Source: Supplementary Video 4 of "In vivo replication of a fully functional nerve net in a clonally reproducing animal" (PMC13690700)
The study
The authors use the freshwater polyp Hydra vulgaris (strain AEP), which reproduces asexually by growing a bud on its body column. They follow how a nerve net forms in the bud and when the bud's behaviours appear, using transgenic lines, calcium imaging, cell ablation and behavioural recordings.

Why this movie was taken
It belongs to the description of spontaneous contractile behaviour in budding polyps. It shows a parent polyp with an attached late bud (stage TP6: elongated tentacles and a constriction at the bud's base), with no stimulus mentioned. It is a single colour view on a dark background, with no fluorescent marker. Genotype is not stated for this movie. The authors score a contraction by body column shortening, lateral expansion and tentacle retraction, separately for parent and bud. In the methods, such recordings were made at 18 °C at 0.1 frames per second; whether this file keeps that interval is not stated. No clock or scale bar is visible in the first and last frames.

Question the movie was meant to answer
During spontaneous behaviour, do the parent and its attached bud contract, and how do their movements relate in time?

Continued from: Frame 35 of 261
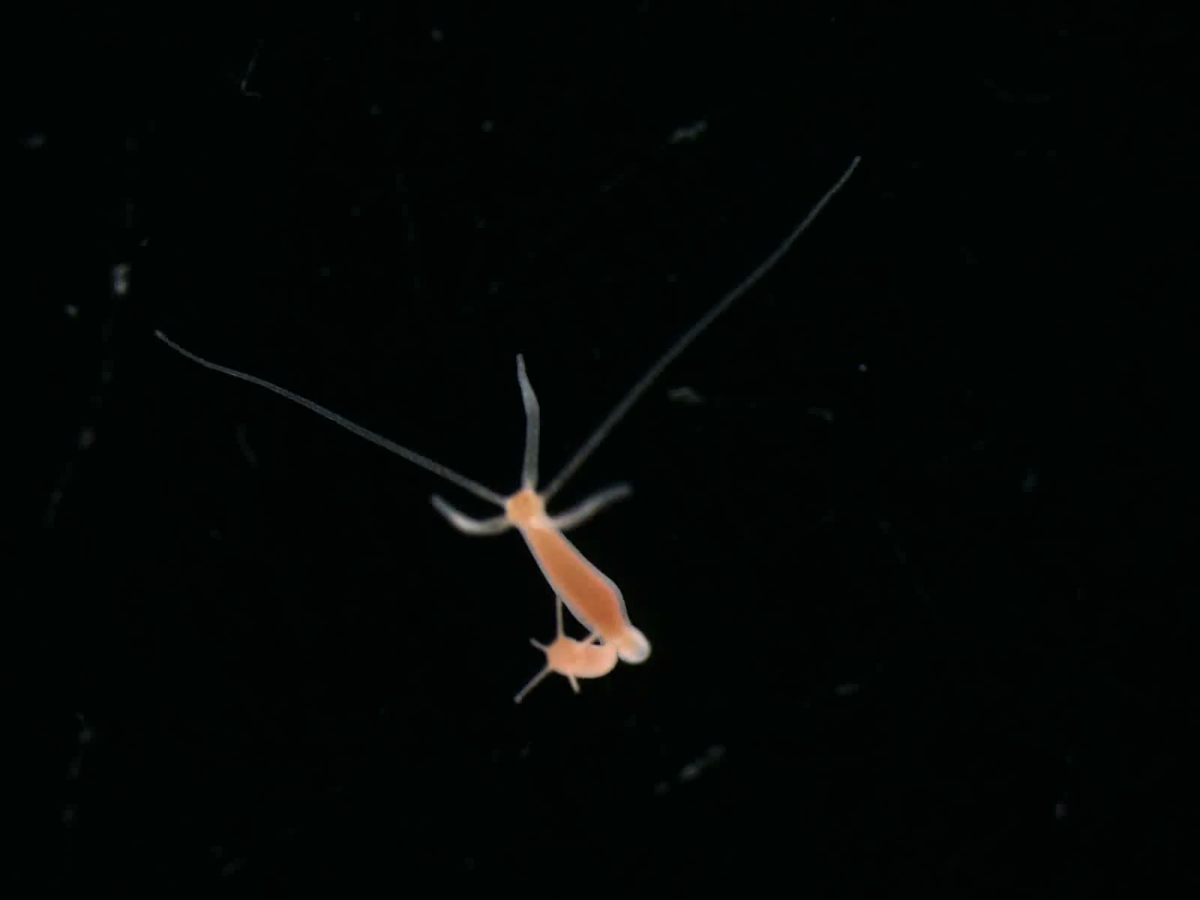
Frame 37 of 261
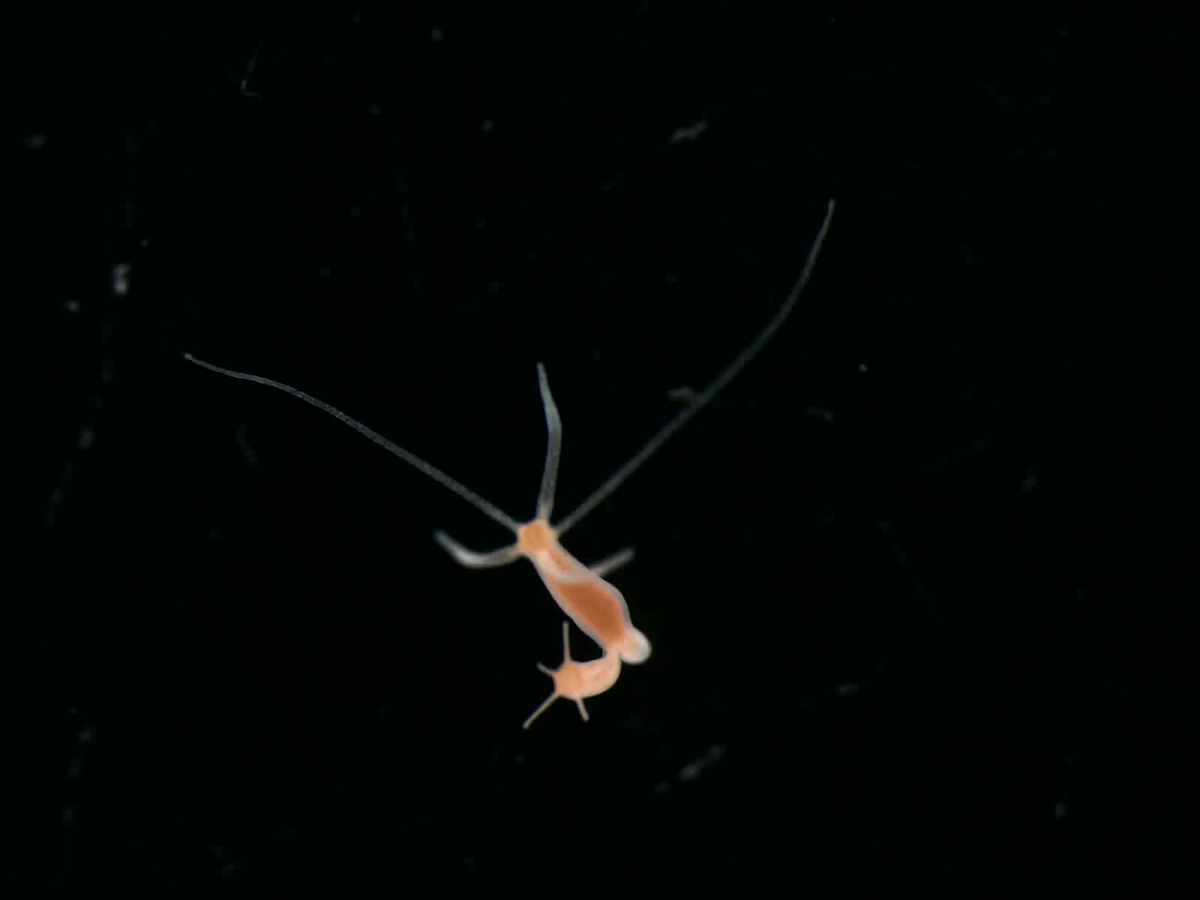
The parent's lengthwise ectodermal muscle is still in its fast phase, drawing the head footward by about 17% of the remaining head-to-foot length. Both frames carry large moves and nothing re-extends, so the surge of the last few frames is continuing, as expected if strong contraction pulses add up faster than the column relaxes; the frames do not separate one pulse from the next. The column becomes proportionally stouter, with little absolute widening.

The parent's tentacles still do not join in. The long threads lose only a few percent of their length; one bends as its base is pulled away, and the upright tentacle appears longer, probably from water drag or a change in tilt. A short tentacle now drapes across the descending upper column.

The bud swings farther from the parent, opening a clear gap at its curved base. It shortens no further, its body looks slightly slimmer and its tentacles stay extended. That weakens the bud contraction I suggested last time and favours bending or tilting by the parental wall, though a brief weak contraction before this is not excluded.

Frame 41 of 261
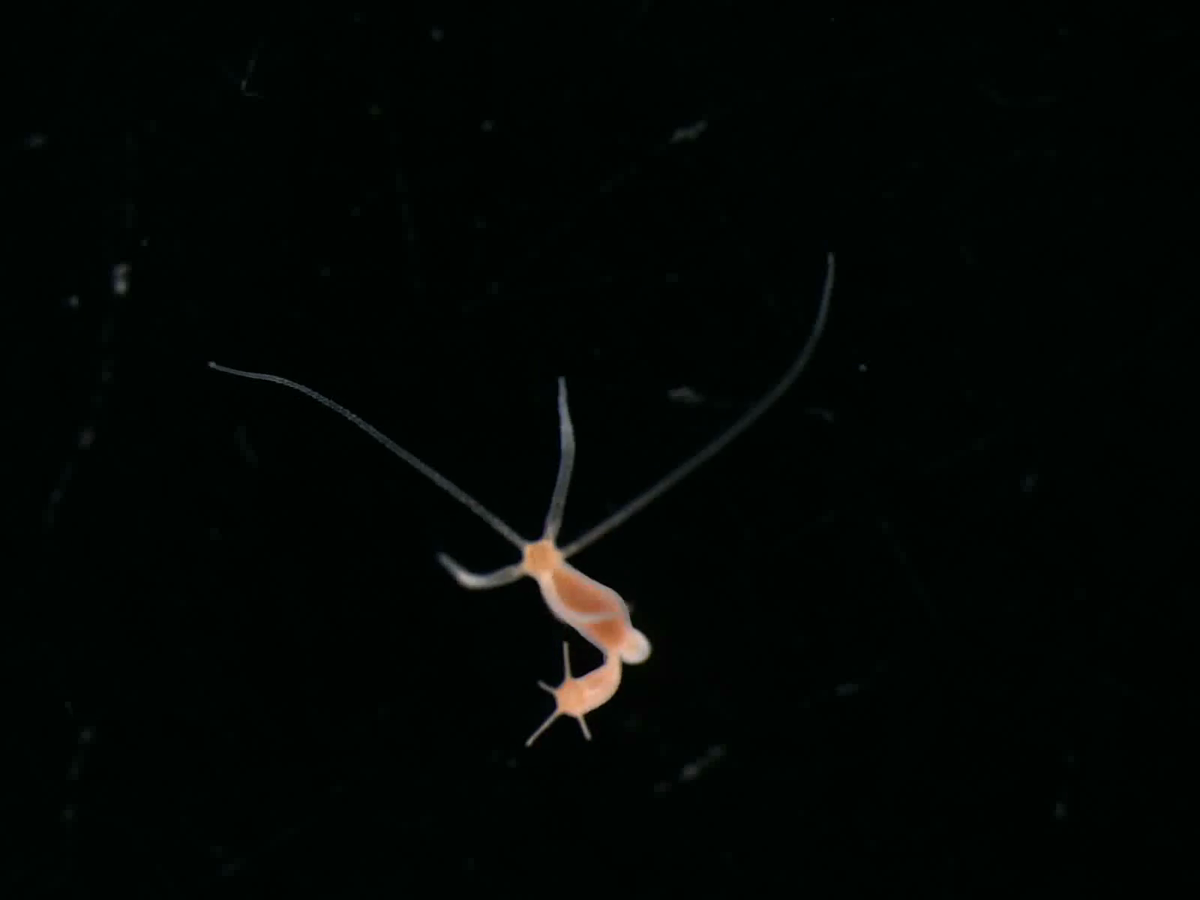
The parent's lengthwise ectodermal muscle keeps shortening the column, by another 12% or so of the head-to-foot distance, but at less than half the pace of the surge just before. The head descends in small, fairly similar moves without re-extending, so a burst seems to be giving way to a weaker drive on top of retained tension. The upper column now broadens as well, probably because gut fluid displaced by shortening presses the wall outward.

The short tentacle draped across the column slides footward and wraps around it; its tip nearly disappears behind, but its traceable length hardly changes, so this is not retraction. One long thread curves more, its tip moving farther than its base with only a few percent loss of length, which could be local tentacle bending or drag.

The bud turns farther from the parent and its head-to-base distance increases slightly, while its tentacles stay extended. It may be unbending, and again shows no contraction alongside the parent's.

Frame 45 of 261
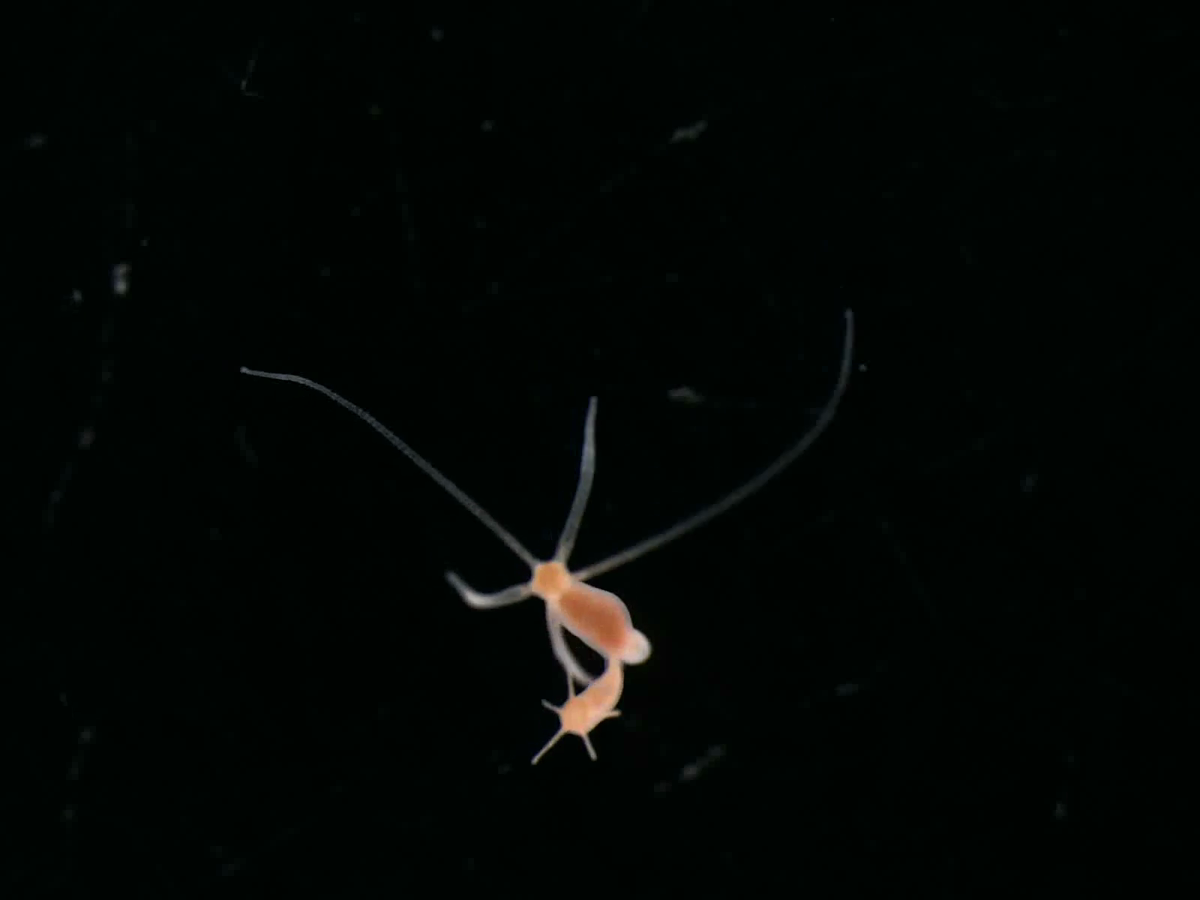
The parent's lengthwise ectodermal muscle keeps shortening the column, bringing the head about 15% closer to the anchored foot with no re-extension. The absolute pace is only a little lower than in the previous frames, so the wall is probably under sustained or closely repeated drive, perhaps slowed as the compressed wall and gut contents resist. The body is now a short, plump sac, so lateral expansion is clear.

The parent's tentacles still show no sharp retraction. The long threads lose only a few percent of their tip-to-base span now, but such small losses have added up to roughly a tenth to a fifth of traced length since they came fully into view, so weak tentacle shortening or tilt may accompany the column's. The draped short tentacle slips off the column and swings toward the bud's base, where the bud's body now hides its tip; it had only been wrapped around.

The bud unbends slightly, lengthening if anything, and a small tentacle appears on its far side, probably because the body rolls as its base is displaced. Its column and tentacles stay extended even as the parent reaches a strong contraction, so the bud's muscle is not visibly following the parent's.

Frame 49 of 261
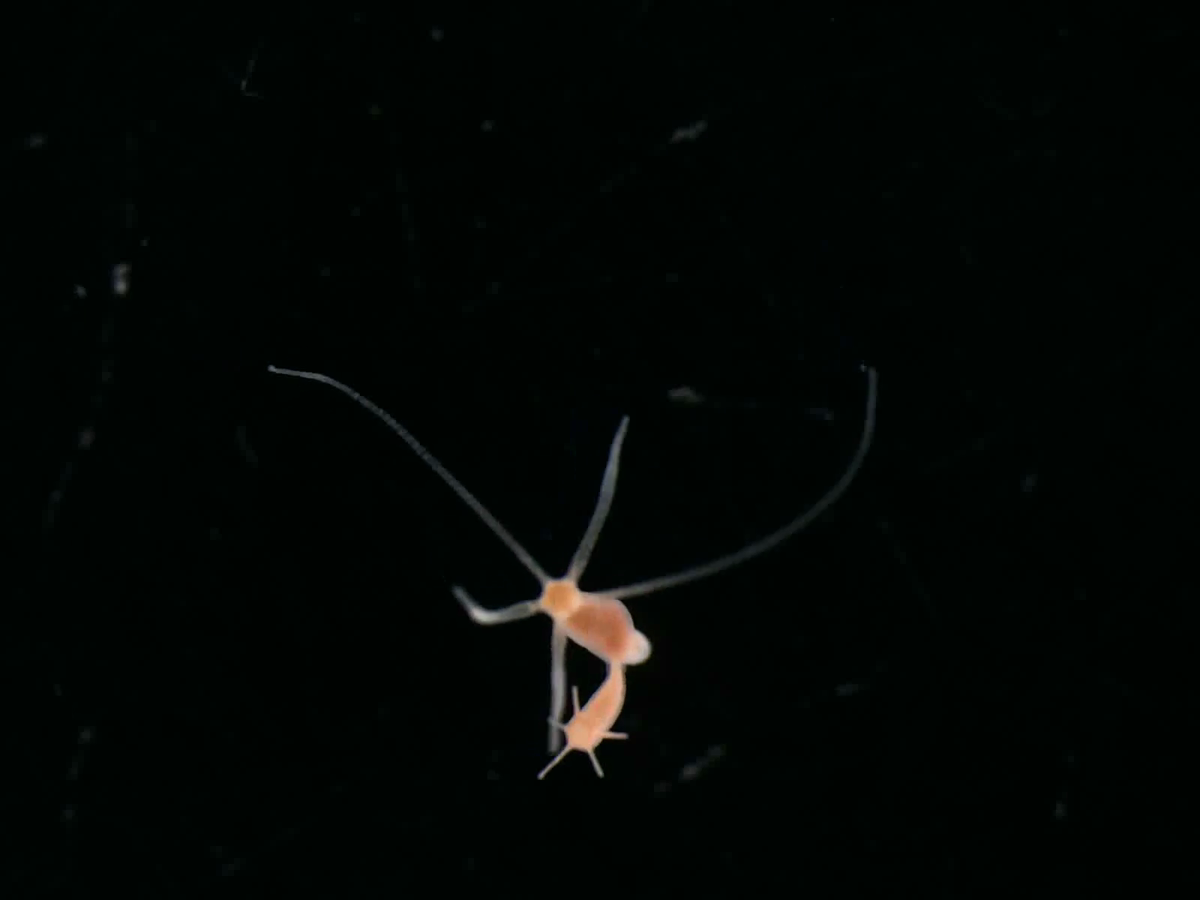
The parent's lengthwise ectodermal muscle is still shortening an already compact column, bringing the head about 15% closer to the anchored foot. The absolute pace is close to that of the preceding frames and nothing has relaxed, so sustained tension with continuing weak drive fits best. The column becomes rounder, as expected if gut fluid is squeezed into a shorter sac.

The parent's tentacles remain uncoupled from this effort. The long threads keep nearly their length, one bending further as its base is towed, and the upright tentacle only leans over. The once-draped tentacle straightens beside the bud, and its tip emerges past the bud's head from behind it, so it has not retracted either.

The bud does the opposite of the parent: its curved body straightens and its head-to-base distance grows by roughly 15–20%, with tentacles extended. Active elongation, passive unbending, or gut fluid pushed in from the parent could each contribute, but synchronous contraction does not fit.

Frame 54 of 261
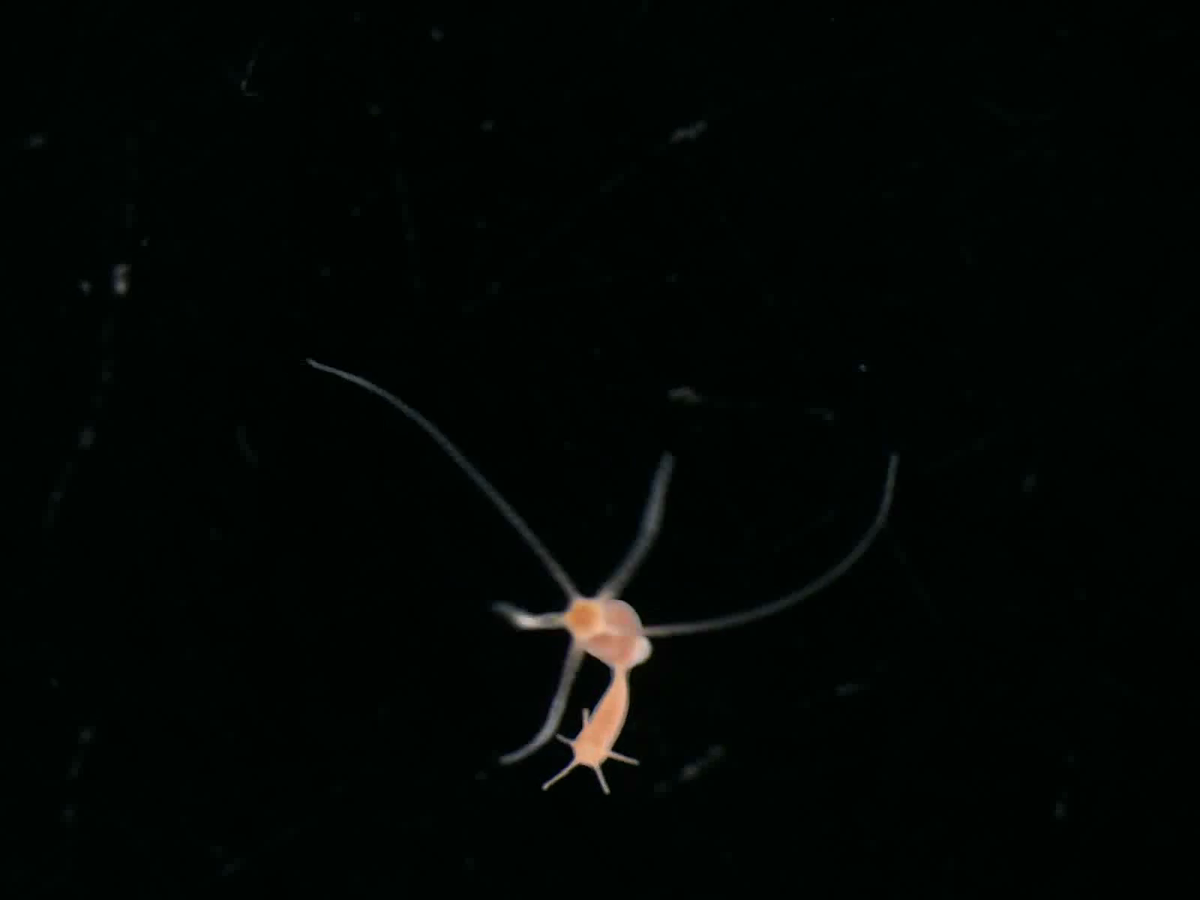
The parent reaches its most compact posture so far as its head moves close to the anchored foot. The head-to-foot distance shrinks by about a third, gradually at first and then by more than half of that in a single frame. That sudden move is a real change of pace, so another strong contraction of the lengthwise ectodermal muscle probably contributes, but not all of this is true shortening. The oral end now seems to turn toward the viewer, with one tentacle crossing in front of the column and others going out of focus, so foreshortening exaggerates the loss.

Tentacle retraction is still weak or absent. The long threads keep nearly their length, and the one beside the bud swings clear without shortening. One short tentacle looks about a quarter shorter, but its blur leaves retraction and tilting in depth equally possible.

The bud straightens further and lengthens slightly, with its tentacles still extended. This again argues against synchronous contraction, though gut fluid displaced from the parent or passive unbending could explain the lengthening without independent bud activity.

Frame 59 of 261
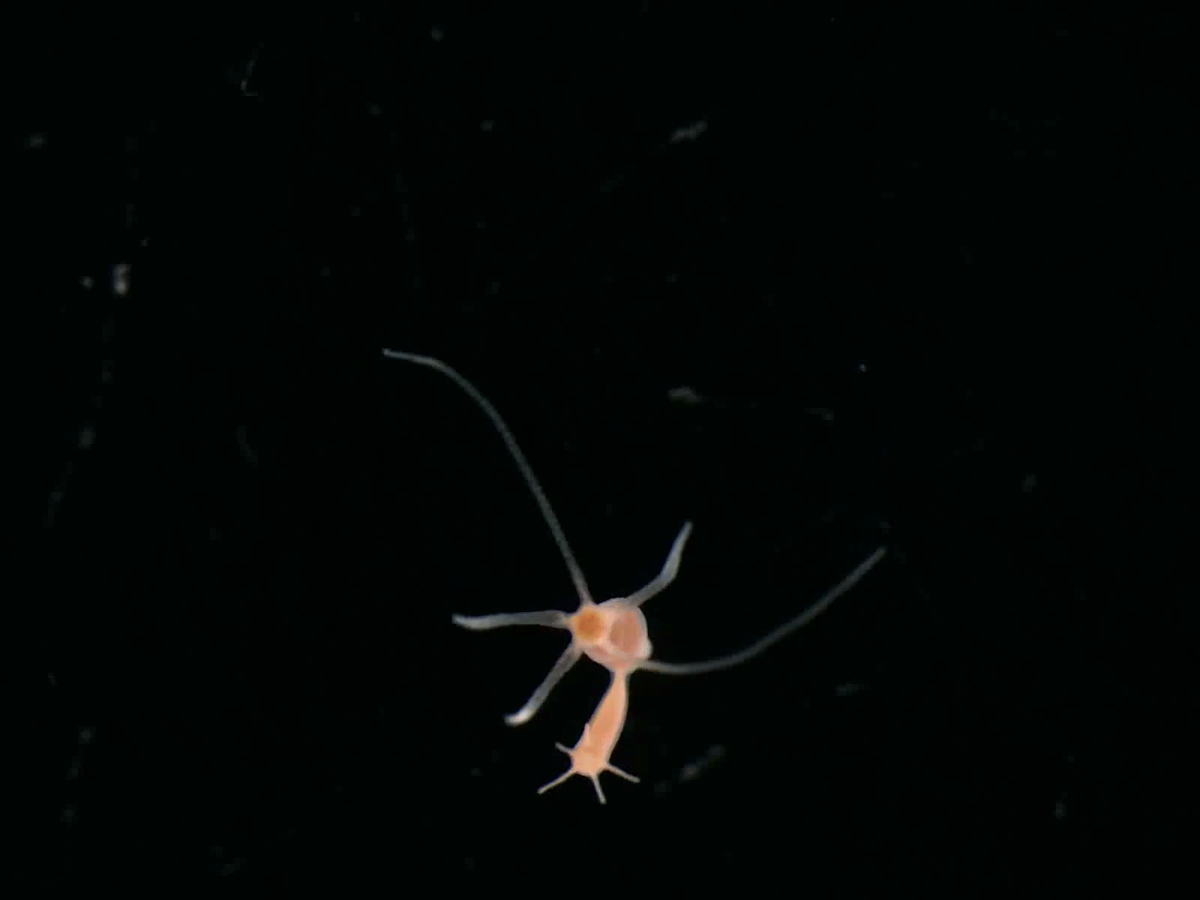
The parent stays fully contracted: its column remains a compact, rounded sac, and its head changes position only slightly. Its lengthwise ectodermal muscle is probably holding tension, but the oral end now faces the viewer more directly and the foot slips largely behind the sac, so any further column shortening cannot be measured. Most of the movement comes early and then slows.

The tentacles give a clearer sign of joining in than their earlier slow loss of length. The long thread beside the foot loses roughly 15% of its length and the other somewhat less, while two short tentacles appear about a third shorter. One short tentacle appears much longer, however, as it swings into view, so tilting of the tentacle crown explains part of these changes. Weak, late retraction is plausible but not established.

The bud again lengthens slightly and slims, keeping its tentacles extended while its body rolls a little. It still does not contract alongside the parent; active elongation, unbending or fluid displaced from the parent's gut all remain possible.

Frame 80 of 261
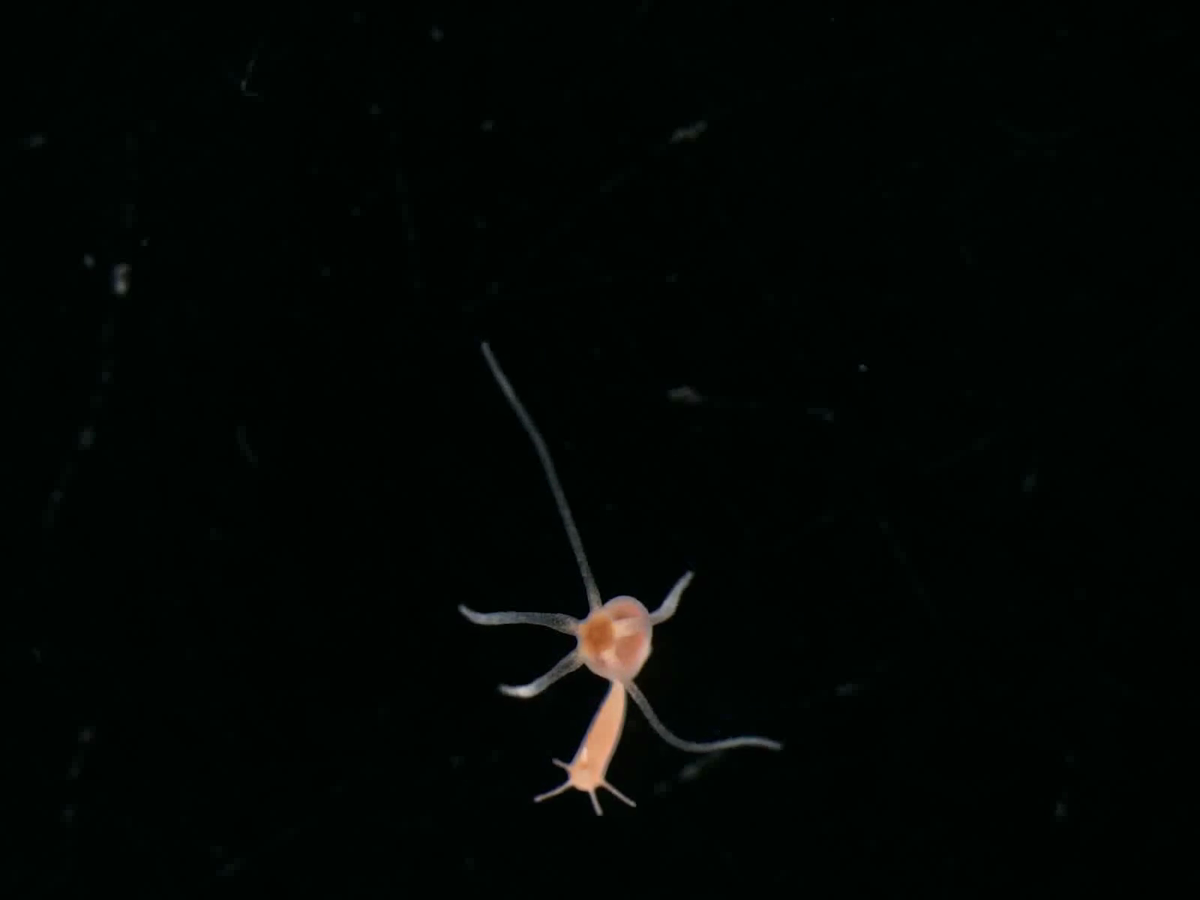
The parent keeps its column contracted while its tentacles now join in more clearly. Its body stays a rounded sac with no re-extension, so the lengthwise ectodermal muscle is probably holding tension, although its end-on posture hides any small change in length.

The tentacles do not act as one unit. The long thread nearest the bud shortens steadily by about a third and bends, and the other loses just over a tenth. Two shorter tentacles first appear to lengthen, then shorten together in the later part of the interval, one curling into a blunt hook, while a third loses about a third of its length. Thickening in several of them favours true muscle shortening, though tilt of the crown may contribute. The early lengthening shows that some of the shortening I noted last time was reversible or only foreshortening.

The bud holds its length, slim shape and extended tentacles throughout. Even with parental tentacles retracting, no matching contraction appears in the bud, and its earlier lengthening has nearly stopped.

